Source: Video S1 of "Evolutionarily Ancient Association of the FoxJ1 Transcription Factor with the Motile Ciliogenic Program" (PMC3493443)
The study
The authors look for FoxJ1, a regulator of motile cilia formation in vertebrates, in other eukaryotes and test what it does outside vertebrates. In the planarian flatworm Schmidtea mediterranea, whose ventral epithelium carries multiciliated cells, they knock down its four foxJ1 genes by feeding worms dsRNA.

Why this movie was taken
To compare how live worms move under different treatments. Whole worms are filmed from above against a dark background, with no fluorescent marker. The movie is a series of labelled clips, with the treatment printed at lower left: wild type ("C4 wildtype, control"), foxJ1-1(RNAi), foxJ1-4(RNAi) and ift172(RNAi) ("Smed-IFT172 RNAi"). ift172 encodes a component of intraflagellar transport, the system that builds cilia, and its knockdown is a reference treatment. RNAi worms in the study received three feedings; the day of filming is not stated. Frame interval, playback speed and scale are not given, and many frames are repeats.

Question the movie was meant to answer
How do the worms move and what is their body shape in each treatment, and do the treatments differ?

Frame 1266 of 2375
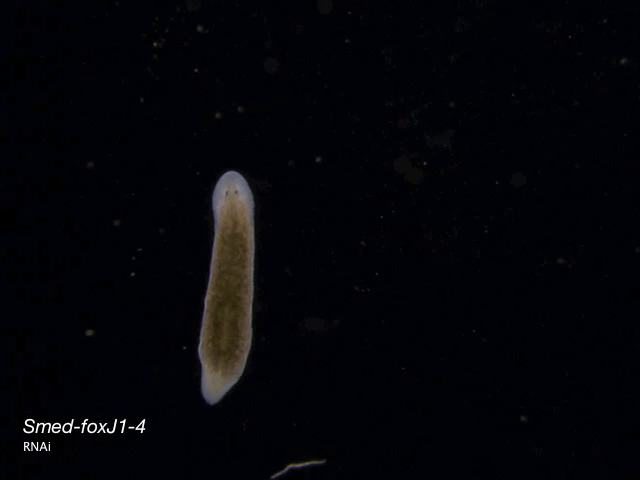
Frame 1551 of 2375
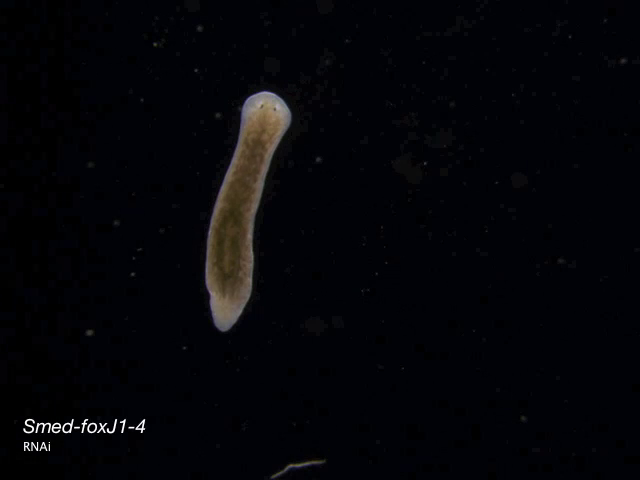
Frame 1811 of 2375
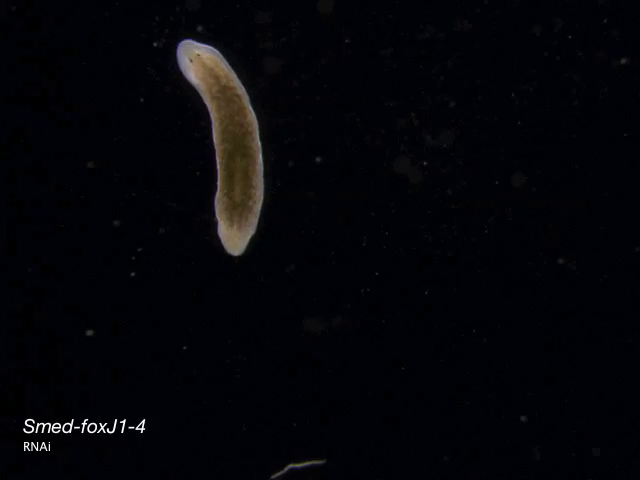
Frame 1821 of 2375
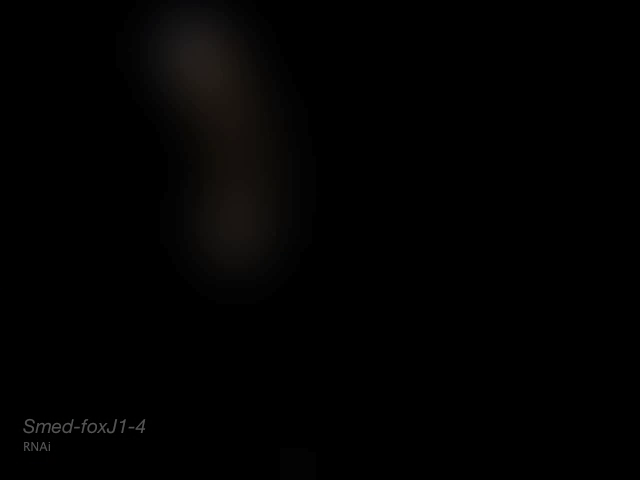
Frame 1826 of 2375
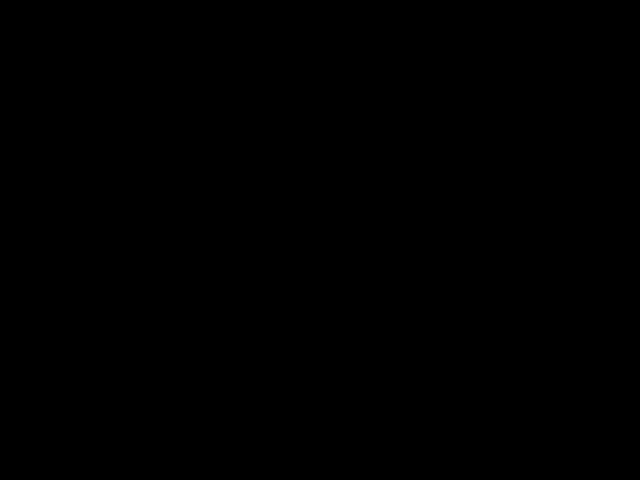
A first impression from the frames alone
Loss of glide exposes a rhythmic head-to-tail peristaltic wave with a similar period in both knockdowns. Seen: a broad, shortened region starts as a flared head, travels to the rear and is followed by another, about one wave per 130 movie frames in both treatments by the earlier count. Established: planarians with failed cilia can move by muscular peristalsis. Inference: two knockdowns acting at different levels (transcription factor and cilium assembly) give a similar tempo, so the period may be set by a neural or muscular rhythm generator rather than by how badly the cilia fail. The tempo match is less expected than the gait itself, but unknown and possibly unequal playback rates could produce it by chance.

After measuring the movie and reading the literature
Worms without working cilia crawl at similar tempo
In one movie, three flatworms that had lost gliding after either of two genes was silenced crawled by muscle waves running from head to tail, about one wave every 125-130 movie frames, which fits the tempo already published for this gait.

What cannot be settled comes first. The movie gives no frame rate, nothing was done to nerves or muscles, and only one foxJ1-4 and two ift172 worms could be measured. The result is therefore a match of period within about 10-20%, in movie frames, in three worms.

Planarians normally glide on ventral cilia. The first reader said that worms lacking them, after either knockdown, crawl by a head-to-tail wave of similar period. Following body width from head to tail through time shows that wave in 3 of 3 measured knockdown worms. Its period is about 123 frames in the foxJ1-4 worm and 126 and 132 in the ift172 worms. The direction exceeds a shuffled null in all three and in neither wild type nor foxJ1-1. The gliding clips are short, but knockdown clips cut to the same length still reveal the wave in 52 of 55 overlapping windows, so its absence from the gliders is informative.

Unequal playback was the main worry. Repeated frames make a worm's step between sampled frames alternate, about two to one, with almost the same beat in every clip. All clips therefore share one mapping of source to movie frames. A wrongly labelled recording rate remains possible.

Some measurements limit the claim. The rhythm is uneven: short windows span 114-168 frames, and one ift172 worm has extra head peaks. The waves are not identical either: the foxJ1-4 wave crosses the measured body in about 72 frames against 84 and 84, with smaller length changes. The period is similar; the whole wave is not.

The match is also expected. A later paper lists peristalsis in this species at 0.26 +/- 0.07 cycles per second, and 0.28 when a drug disrupts cilia. If the movie plays in real time at 24-30 frames per second, these worms cycle at 0.19-0.24. The best explanation is ordinary peristalsis.

That a neural or muscular rhythm sets the tempo is plausible but untested. Nor does the movie contrast mild with severe ciliary loss, because Figure 4 shows severe loss in both knockdowns. Two ift172 worms in one field, 1.36-fold different in length, have near-equal periods: a hint from two animals.

The source paper reports inchworming in words, with no tempo found in the text read or in Figures 3, 4 and S1. What is left as new is a measurement of a known gait. Many worms of different sizes filmed at a stated rate would test whether period is fixed.

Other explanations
1. Chance match from unequal recording or playback, 0.08. For: no times given. Against: same 1,2 source-frame cadence in every clip. A clip recorded at another true rate but stored at the same nominal rate would escape. Test needed: original files with timestamps; cannot be run.
2. Scrunching, the noxious escape gait, 0.03. For: oscillating length. Against: travelling width wave and length change of 0.07-0.20, against 0.39-0.49 for the S. mediterranea scrunching rows read.
3. Turning, edge or segmentation artefact, below 0.02. For: turns and the edge raise WT modulation. Against: the test finds no wave in WT or foxJ1-1 yet finds it in 52 of 55 overlapping knockdown windows of the same length; waves visible by eye.
4. Neural or muscular oscillator with period independent of body length: a mechanism beneath the best explanation, not a rival to it, about 0.25. For: B and C, in one field, differ 1.36-fold in length with periods of 126 and 132. Against: 2 worms, 10-20% precision, no neural test.

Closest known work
PMC6894859 (passages read), nearest: Table 3 gives S. mediterranea peristalsis frequency, elongation and speed (n=14, from the authors' earlier scrunching paper, not opened) and a similar frequency when anandamide disrupts cilia (n=7). Same: characteristic tempo after ciliary failure by more than one cause. Differs: no foxJ1-4 versus ift172 comparison and no head-to-tail kymograph in the passages read.
PMC9362985 (passages read): peristalsis as a contraction from head to tail after disruption of ciliated cells; no knockdown tempo.
PMC10002865 and PMC4799839 (passages read): reviews; loss of ciliary genes causes inchworming (the first includes foxJ1-4); no tempo in the passages read.
PMC3493443 (source): gait in words only.
Left as new: the measured period and wave for these three worms, and the two-worm hint on body length.

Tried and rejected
Long-range lag from head to rear in foxJ1-4 was ambiguous by whole periods; replaced by summed adjacent lags. Absolute frame rate: no metadata file in the data folder. First draft treated the short control clips as weak negatives; matched-length windows show the test has power there. A claim that the whole wave is alike in both knockdowns was dropped: transit and amplitude differ. Nine literature searches found no foxJ1-4 versus ift172 tempo comparison.

